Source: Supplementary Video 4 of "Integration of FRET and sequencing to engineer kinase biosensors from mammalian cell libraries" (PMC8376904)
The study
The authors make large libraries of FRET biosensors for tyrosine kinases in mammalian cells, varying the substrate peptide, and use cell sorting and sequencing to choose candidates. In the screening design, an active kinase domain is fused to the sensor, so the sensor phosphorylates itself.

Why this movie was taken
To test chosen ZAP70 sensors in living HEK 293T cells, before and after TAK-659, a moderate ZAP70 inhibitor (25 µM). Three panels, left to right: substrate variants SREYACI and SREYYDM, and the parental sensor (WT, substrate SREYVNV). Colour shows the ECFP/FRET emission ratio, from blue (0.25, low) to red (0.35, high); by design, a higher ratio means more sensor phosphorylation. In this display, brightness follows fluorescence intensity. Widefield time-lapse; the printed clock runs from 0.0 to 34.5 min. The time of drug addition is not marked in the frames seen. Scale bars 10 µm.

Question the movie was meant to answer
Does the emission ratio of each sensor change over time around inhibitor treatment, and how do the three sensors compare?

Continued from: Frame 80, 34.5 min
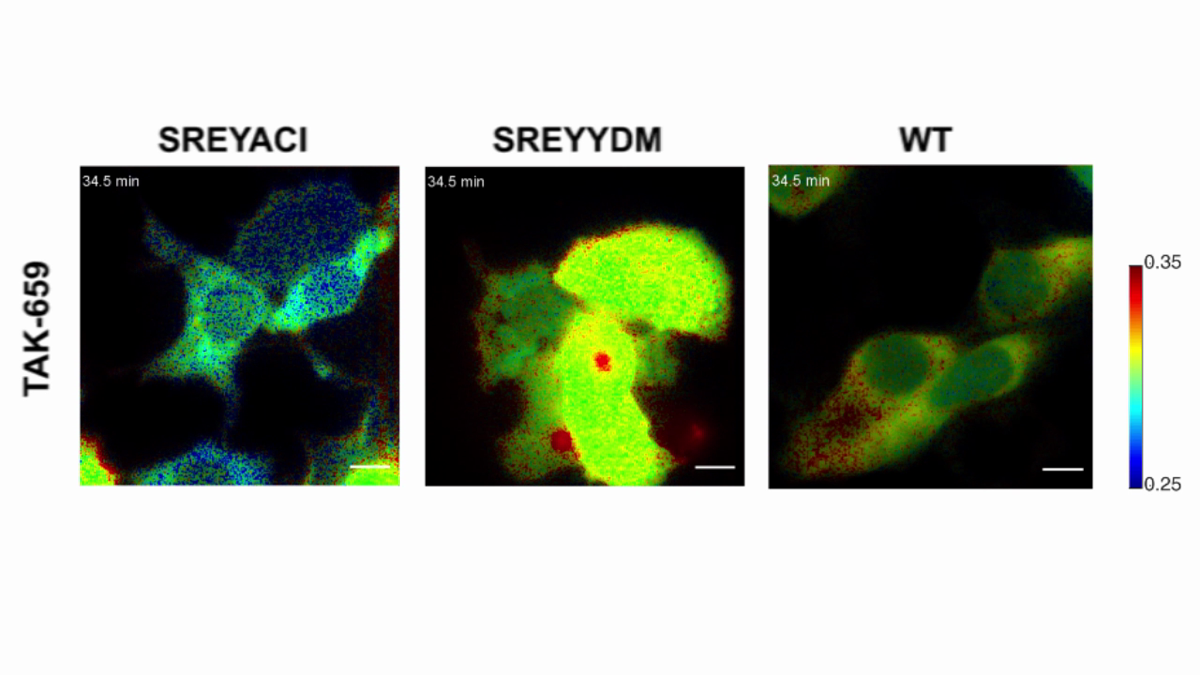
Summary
The ZAP70 sensor works as a balance. The kinase, probably fused to the sensor as in the screening design, phosphorylates the substrate, and the cell's phosphatases remove the phosphate. In sensors of this type, an SH2 domain binds the phosphorylated substrate, lowering FRET [PMC2211399, PMC11048185] and so raising the ratio. TAK-659 should tip the balance toward the phosphatases; it is selective for SYK, with a reported ZAP70 IC50 of 87 nM against 3.2 nM for SYK [PMC5352193].

To 4.5 min all three cell sets are near baseline, with SREYYDM at the display limit and SREYACI and WT showing high cytoplasm and intermediate nuclei. Cells in all fields reshape from about 6.0 to 9.0 min, when drug probably arrived. WT starts falling at 6.0 min and levels off by about 16.5 min. SREYACI stays fairly steady to 9.0 min, falls clearly from about 12.0 min, and keeps declining, with a small reversal by 31.5 min. SREYYDM drops abruptly at 9.0 min, rebounds at 13.5–18.0 min, then falls to near mid-scale by 31.5 min. Bright and dim SREYYDM cells jump together, so an optical or mixing effect shared by that field probably contributes.

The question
The movie answers this partly. All three sensors report a lower ratio by the end, consistent with ZAP70 inhibition. SREYACI shows the clearest sustained fall, about 0.035 in cytoplasm (compare 9.0, 18.0 and 34.5 min). SREYYDM falls by at least about 0.03 (0.0, 27.0 and 34.5 min), but its start is clipped and its rebound at 18.0 min leaves size and timing uncertain. WT changes least overall, about 0.02 in the upper cell's cytoplasm and 0.01 in nuclei, yet by 16.5 min its cytoplasm had fallen as far as SREYACI's. The lead of SREYACI comes from its later, slower decline.

In the study's companion movie, kinase-dead ZAP70 sensor does not fall in TAK-659 although its cells also reshape. That argues against bleaching or shape change as the main cause, and acceptor bleaching alone should raise this ratio. No such control appears in this movie, drug addition is unmarked, and each field holds few cells. The movie suggests a larger final response from the chosen substrates, without proving a ranking.

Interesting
SREYACI and WT nuclei read about 0.02 below their cytoplasm from the start, and WT keeps a smaller gap. Nuclear phosphatases may be more active, or kinase activity lower. The companion kinase-dead cells differ by only about 0.004 between edge and centre, so optics probably explains a small part; the cause remains uncertain. Test nuclear-targeted and nuclear-excluded sensors, a non-phosphorylatable Tyr-to-Phe sensor, and a phosphatase inhibitor.

Compact spots in the lower SREYYDM cell stay high as their surroundings fall (27.0 and 34.5 min). The side spot is visible from 9.0 min and clipping could have hidden it earlier. The central one is absent at 12.0 min, appears as a diffuse area by 15.0 min and then condenses, so it formed or moved into view. They may hold shielded sensor, an acidic compartment that quenches the acceptor, or debris; a similar round body in the study's inhibitor-comparison movie is high before any drug. I am fairly sure of the spots, not of their identity. Test with a lysosome marker, pH neutralization, a dead-cell dye and the Tyr-to-Phe sensor.

The lower-left WT cell always has the highest WT cytoplasm. It falls from the display limit by at least about 0.02 by 16.5 min, then regains a little by 34.5 min as it dims. Cells may differ in kinase expression, phosphatase activity or drug exposure, and background could add; confidence is low with one cell. Test by tracking many cells, comparing sensor expression with response, then adding a higher dose and washing it out.

